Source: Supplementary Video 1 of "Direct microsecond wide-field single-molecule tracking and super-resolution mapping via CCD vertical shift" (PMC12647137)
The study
The authors present SpeedyTrack, a way of running an ordinary EM-CCD camera so that single molecules can be imaged in the wide field at sub-millisecond time steps. After each short exposure the whole charge image is shifted down the chip by a few rows; after many exposures the chip is read out once as one frame. The vertical axis of a frame therefore mixes position and time.

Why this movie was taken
It shows example raw data from a solution sample, with no cells: carbonic anhydrase (30 kDa) labelled with the fluorescent dye Cy3B, at about 100 pM, in phosphate-buffered saline, with the focal plane about 3 µm into the sample. Grey level is Cy3B fluorescence. Each timepoint is a 300 µs exposure plus a 7.5 µs shift of 15 rows, typically repeated 68 times per frame, followed by about 40 ms of readout. The left, centre and right panels show frames from the beginning, middle and end of one run; the printed numbers are frame numbers, not times. Scale bar 5 µm.

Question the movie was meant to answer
What do single molecules look like in the raw frames, and how do the frames compare between different stages of the run?

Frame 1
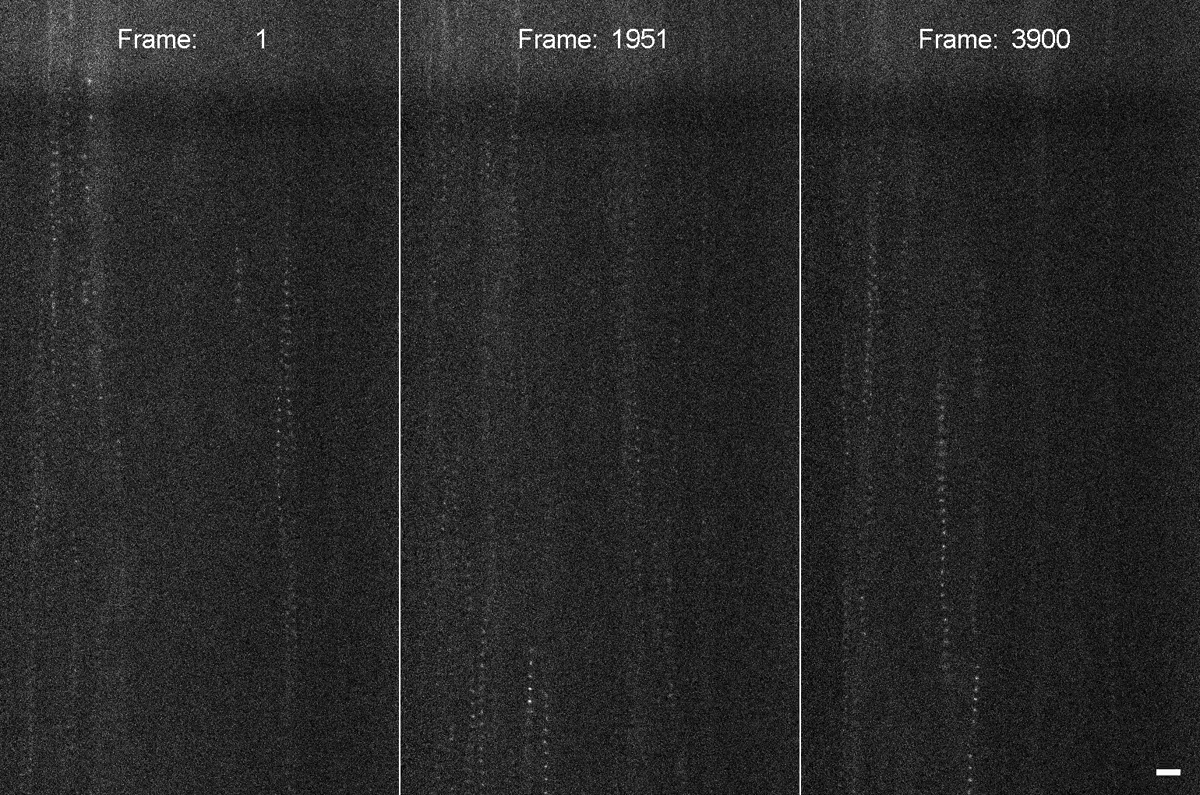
Carbonic anhydrase, a compact 30 kDa enzyme that normally hydrates CO2, is here a freely diffusing particle carrying Cy3B. Its catalysis is not being tested. Water molecules buffet it into Brownian motion. GFP, slightly smaller, diffuses at about 87 µm²/s in buffered saline (PMC13220185), so roughly 90 µm²/s is expected, or about 0.2 µm along each axis per 300 µs step.

Single proteins are already resolved: each string of evenly spaced dots is probably one molecule sampled every 307.5 µs, not a filament or a row of proteins. Sideways wander is real displacement, whereas vertical spacing is mostly the imposed shift. Older exposures lie lower, because proteins still fluorescing during the slow readout smear into continuous streaks in the bright band at the top. A short string of about six dots spans roughly 2 ms; it probably ends as the protein leaves focus, though bleaching or blinking would look similar. Two closely parallel strings in frame 1 suggest two molecules, and hazy streaks are probably out-of-focus ones.

Frames 1, 1951 and 3900 hold similar numbers of clear strings (6, 7 and 5), consistent with fresh protein diffusing in. The diffuse background is lower later, by roughly a tenth and a third, so out-of-focus dye or other background fluorescence has declined; three frames cannot say whether protein has.

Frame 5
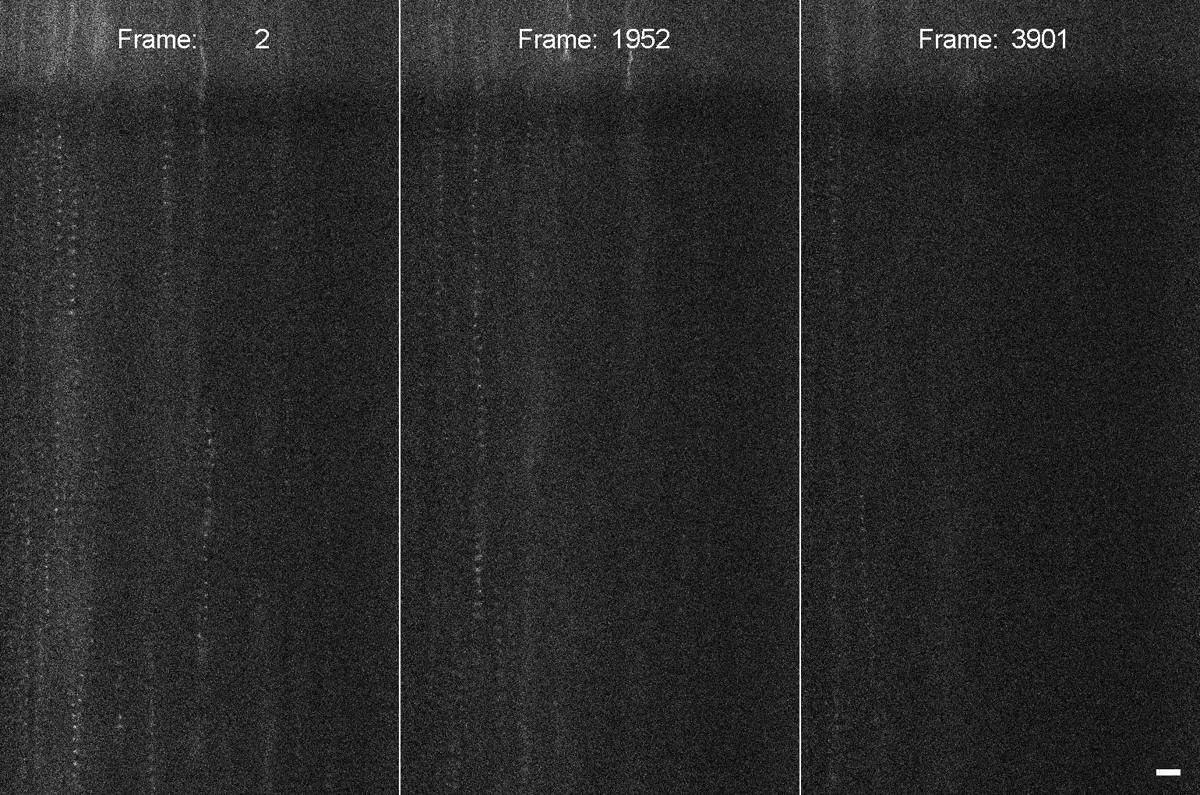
Thermal diffusion has replaced the proteins in view: none of the clear strings in the previous frames continues in frames 2, 1952 or 3901. That fits the roughly 40 ms readout gap, during which carbonic anhydrase diffusing at about 90 µm²/s should move some 2.7 µm along each axis, usually enough to leave the focal slice. Each frame is therefore close to a fresh sample of the solution.

In frame 2, one string of about 19 steps, near 6 ms, wanders sideways by about 2 µm, plausible for free diffusion. Its dots blur and sharpen again, so this protein probably moved away from focus and back. A string in frame 1952 spans about 13 ms, a long stay in focus, so it could be one lingering molecule or two in succession.

Frame 3901 holds fewer, fainter strings than frame 3900. A drop within one frame is better explained by chance occupancy than by gradual bleaching over the run.

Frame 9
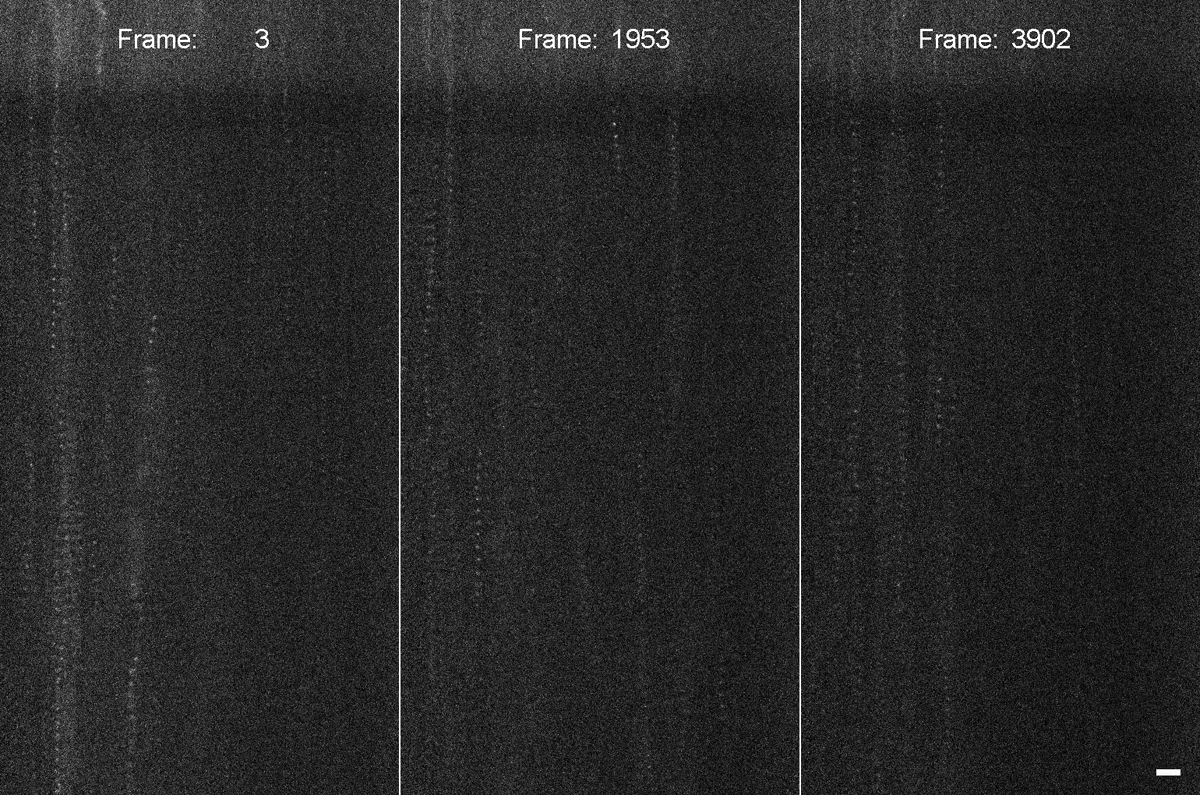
Fresh carbonic anhydrase has again drifted into view: frames 3, 1953 and 3902 show largely new strings. Frame 3902 holds more than 3901, but both are sparse beside frames 2 and 3. Loss of protein or dye would build up over minutes, so a rise from one frame to the next shows chance occupancy and says nothing for or against such loss.

In frame 3, one protein appears in focus for about ten exposures, spreads into a broad haze that drifts sideways for some 7 ms, and compact dots return about 10 ms after the start. This probably traces diffusion along the optical axis, out of focus and back, because a bleached or dark molecule would leave no haze. The total shift of 4-5 µm is large, though: diffusion at 90 µm²/s should give about 1.3 µm in that time, so a second molecule or a faster free Cy3B dye is possible.

A string of about 13 steps in frame 1953 lies in nearly the same lateral position as one in 1952. Coincidence or a returning protein could explain it.

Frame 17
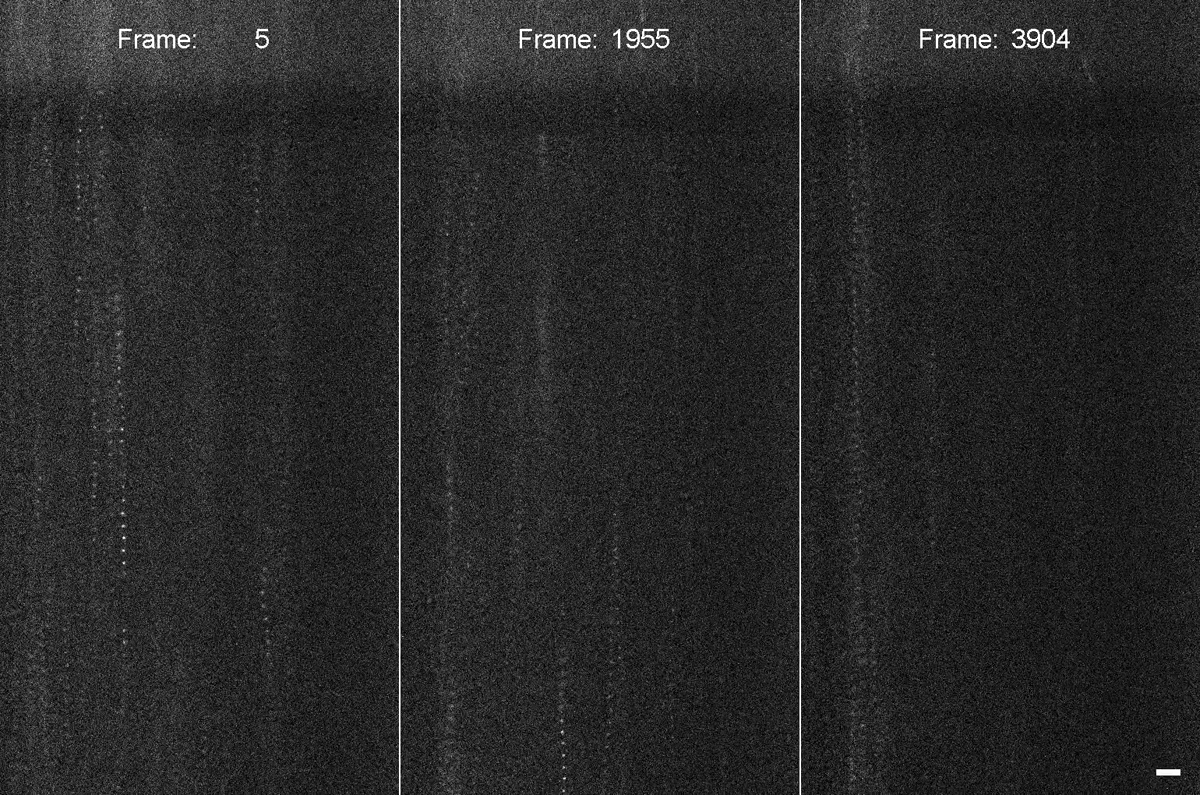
Diffusion keeps bringing a new set of proteins into focus, and no clear string in frame 5, 1955 or 3904 demonstrably continues one from the frames before.

In frame 5 a few exposures of faint dots are followed by roughly 1.5 ms without signal, then a protein switches on near its brightest in almost the same lateral position. It stays sharp for about 20 exposures, near 6 ms, drifting sideways only about 1 µm, as expected for carbonic anhydrase, and blurs before it disappears. With no broad haze in the dark gap, the dye probably entered a dark state and recovered, unlike the defocus seen in frame 3, though a second molecule is possible. In frame 1955 a protein is already bright when the frame's record begins and fades within about 3 ms, so its residence time is only a minimum.

A blurred lane spans most of frame 3904, where illumination is strongest, suggesting several out-of-focus molecules in turn. Over the first five frames of each stage the early ones hold on average about 9 clear strings, the middle ones 4 and the late ones fewer than 2, which hints at loss but rests on few molecules.

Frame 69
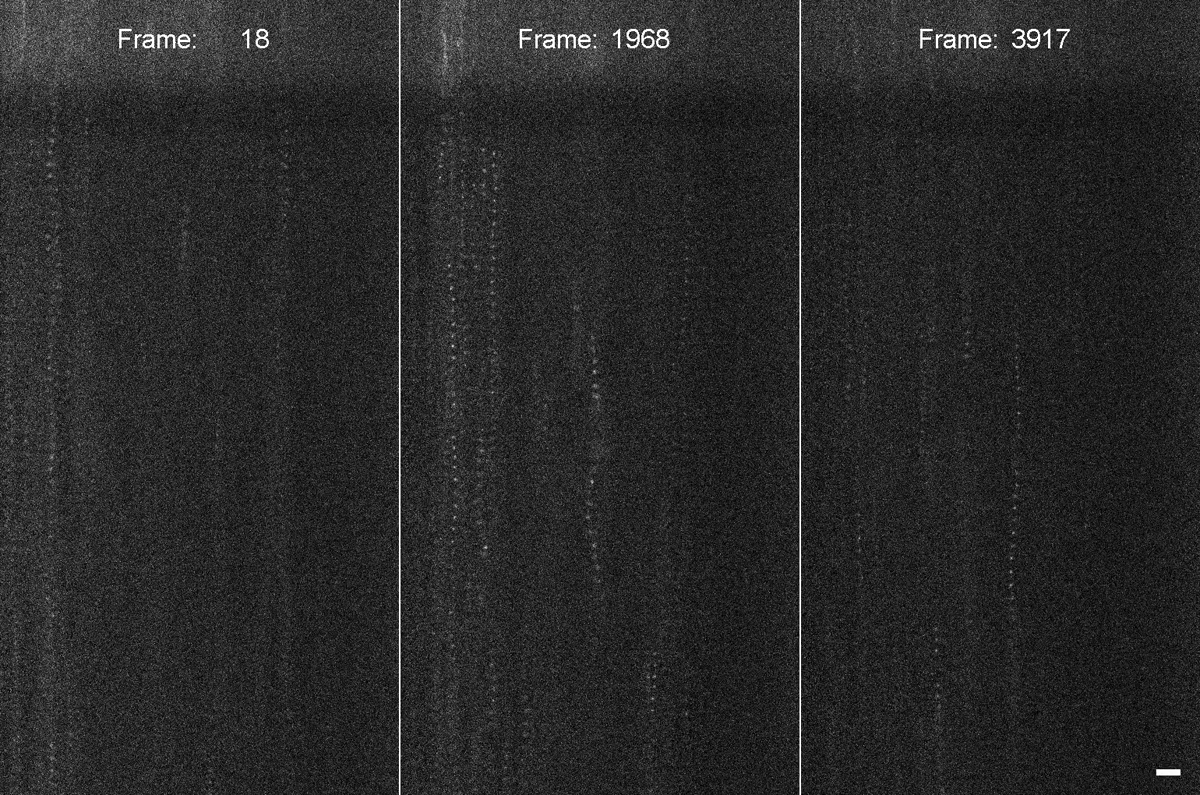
Diffusion keeps renewing the proteins in focus, and occupancy fluctuates at every stage of the run. Frame 18 is now sparse, frame 1968 crowded, and frame 3917 holds several strings. Independent arrivals at 100 pM would produce such swings. The averages nevertheless differ: over the first 18 frames of each stage there are about 7 clear strings per frame early, 5 at mid-run and fewer than 3 late, with dots of similar brightness. That points to fewer detectable proteins late rather than dimmer ones.

In frame 1968 one protein is sharp, blurs for roughly 1-2 ms, then sharpens again, wandering only 1-2 µm sideways over about 7 ms. This fits carbonic anhydrase leaving focus and returning better than the large jump in frame 3. A protein in frame 3917 drifts about 1.5 µm in nearly 8 ms, also as expected. In frame 7, by contrast, a string breaks twice for 1-2 ms and resumes in line without obvious haze, supporting Cy3B dark states.

Molecules repeatedly appear on the brighter-background side of each panel, probably because uneven illumination favours detection there, rather than because protein accumulates.

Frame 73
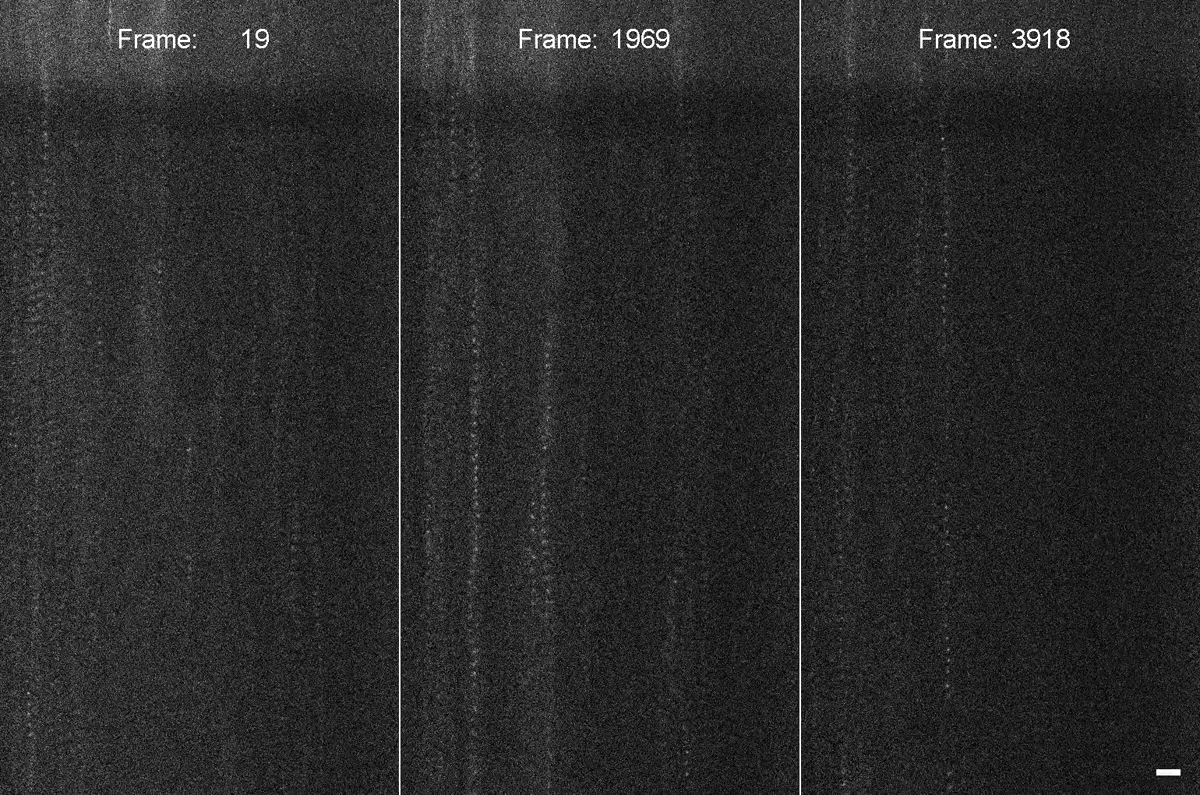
Diffusion has again exchanged the proteins in focus: no clear string from frames 18, 1968 or 3917 can be followed into 19, 1969 or 3918, which argues against immobilised molecules dominating these signals.

In frame 1969 one protein stays visible for more than 10 ms while wandering only 1-2 µm sideways, within expectation for carbonic anhydrase. Nearby, two strings run side by side for a few milliseconds, most simply two independent proteins about 2-3 µm apart.

In frame 3918 a string dims for roughly 4 ms, then returns almost in line. One protein leaving focus and returning, a Cy3B dark state, or a second molecule could each explain it, and the faint interval does not distinguish them. In frame 19, broad haze lasting about 4 ms condenses into a few compact dots, more clearly suggesting a protein diffusing up or down into focus, although an overlapping out-of-focus protein is possible.

Frame 19 is faint and 3918 still holds a long string, so single frames at any stage can run against the average; that spread is chance arrival and does not cancel the lower late average.

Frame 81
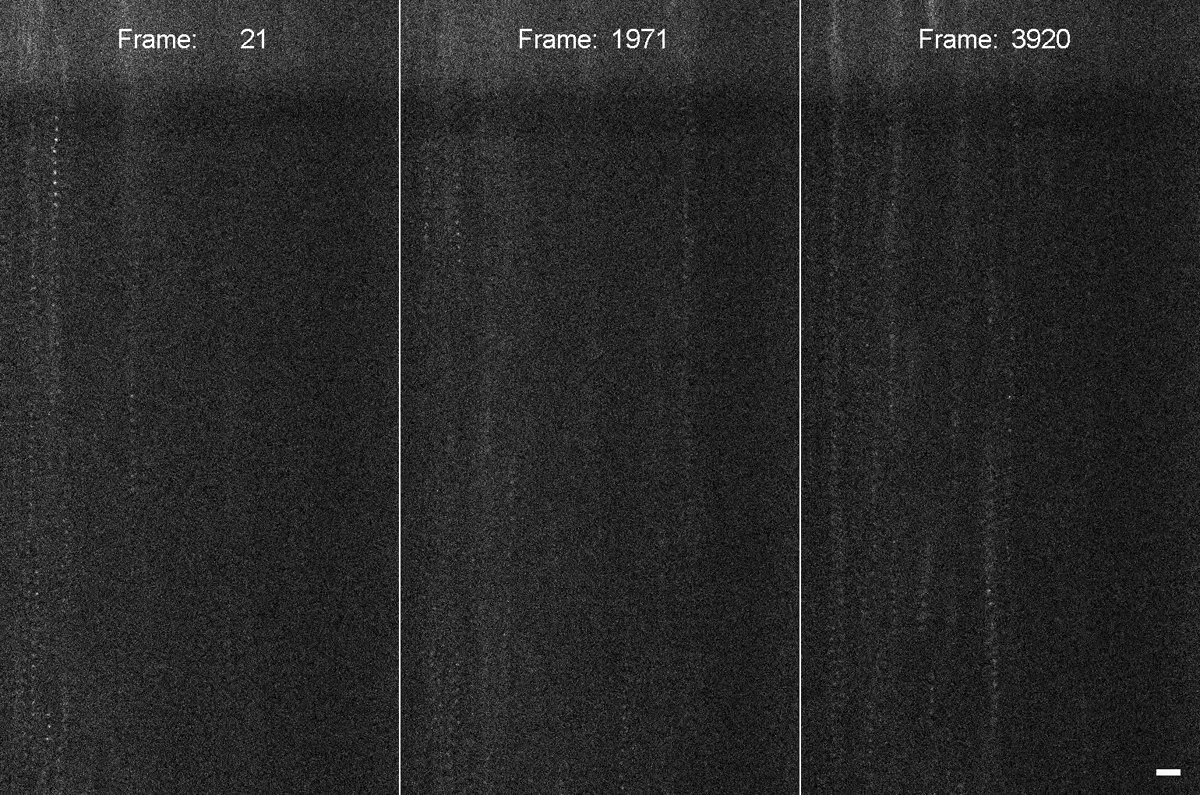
Random arrivals still set how many proteins are in focus from one frame to the next. Frame 1970 is crowded but 1971 holds only faint strings, as few as the dim, blurred ones in late frame 3920. The faint strings in 1971 lie near the lateral positions of brighter ones in 1970, so a few molecules may have lingered or returned out of focus, although coincidence is likely in this crowded, best-lit region. Averaged over the first 21 frames of each stage, the late one holds about 40% as many clear strings as the early one.

One long string in frame 1970 lasts roughly 12.5 ms and wanders over about 1.4 µm, which is what free carbonic anhydrase should do in that time (about 1.5 µm). Broad, dim strings in frame 3920 last about 6-8 ms, probably proteins slightly off focus. In frame 21 a dimmer stretch leads in line into sharp bright dots, consistent with motion along the optical axis towards best focus, and the protein is still bright when the timed exposures end.

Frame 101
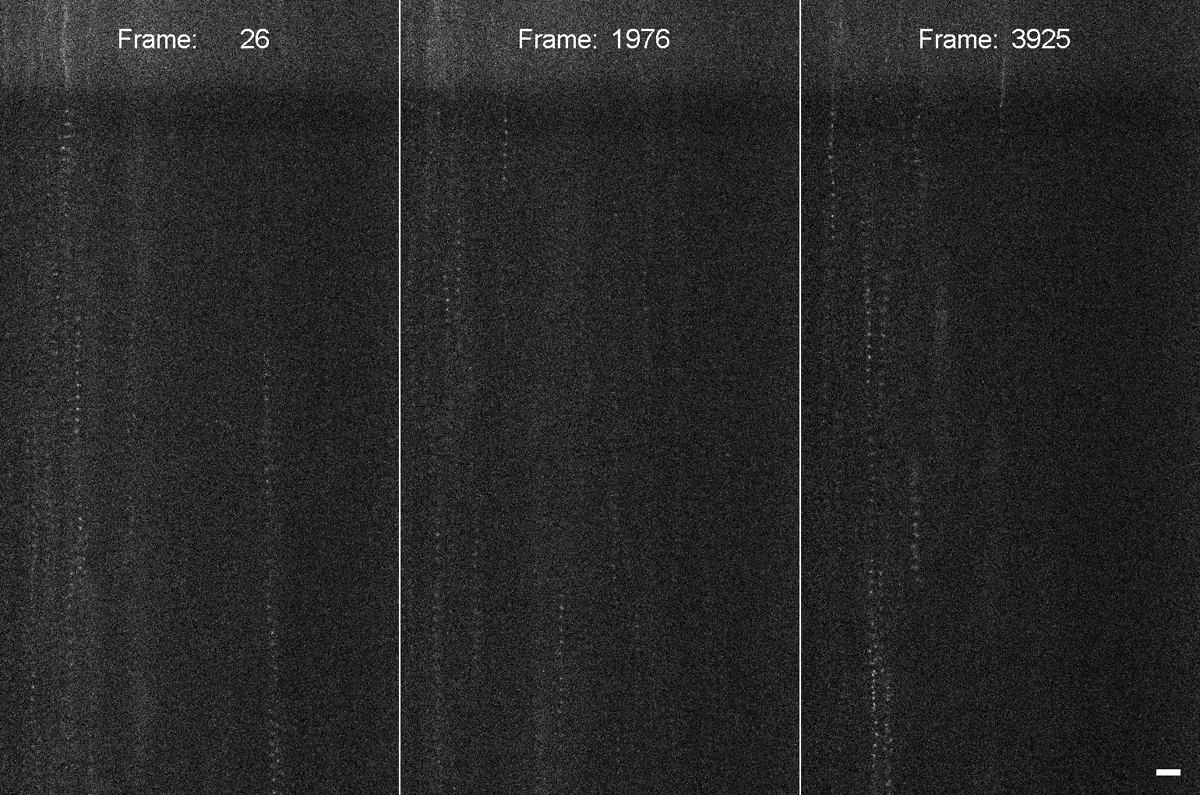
Carbonic anhydrase keeps exchanging with the bulk, and frame 3925 is crowded two frames after the sparse frame 3923. Such a rebound within 0.1 s shows how strongly chance occupancy varies. It cannot test a loss over minutes, for which the averages matter: the late stage still holds fewer than half as many strings per frame as the early one.

In frame 26 one protein stays visible for at least 11 ms, since it is already present when the frame's record begins, while wandering about 2 µm sideways, close to the 1.4 µm expected. It lies in the dimmer half of the field, so protein is present there too, consistent with uneven illumination limiting detection. Strings appear within about 2 µm of the same lateral position in frames 24, 25 and 26. With about 60 ms between frames, free diffusion should carry one molecule several micrometres, so returns, separate proteins or transient retention are all possible.

In frame 3925, strings a few micrometres apart probably mark independent proteins. Another string starts abruptly at its brightest and later blurs out, suggesting that the dye recovered from a dark state, or that the protein crossed the edge of the imaged strip, before it drifted out of focus.

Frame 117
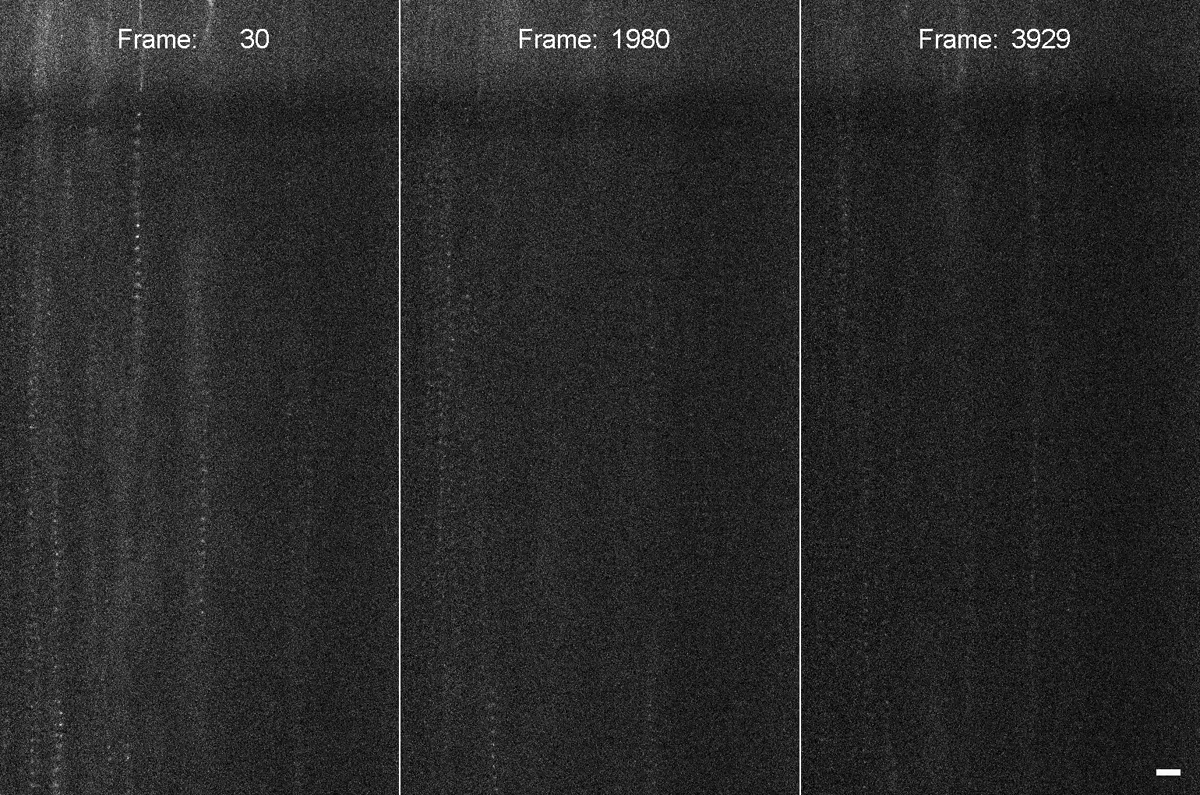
Diffusion keeps swapping proteins through focus, but occupancy clearly differs between stages here. Frames 27 to 30 each hold several strings, whereas 1980 is faint and 3926, 3928 and 3929 are sparse, with only 3927 showing a bright string among the late frames. Single frames at 100 pM fluctuate, but the average over the first 30 frames falls from about 6 clear strings early to 4.5 mid-run and 2.5 late. Over a run of roughly four minutes, adsorption to glass would remove protein, as happens in other dilute samples on unblocked coverslips (PMC9650645), and cumulative bleaching could add to the loss.

In frame 30, one protein stays visible for about 7 ms with under 1 µm of sideways drift, reasonable for free carbonic anhydrase. Elsewhere, a string of compact dots dissolves into a broad haze lasting about 4 ms and shifted some 2 µm, probably one protein leaving focus axially, though two molecules could overlap. Frame 3929's long, faint string wanders little over about 13 ms; it may be a slightly defocused protein or one slowed by brief adsorption to a surface or particle.

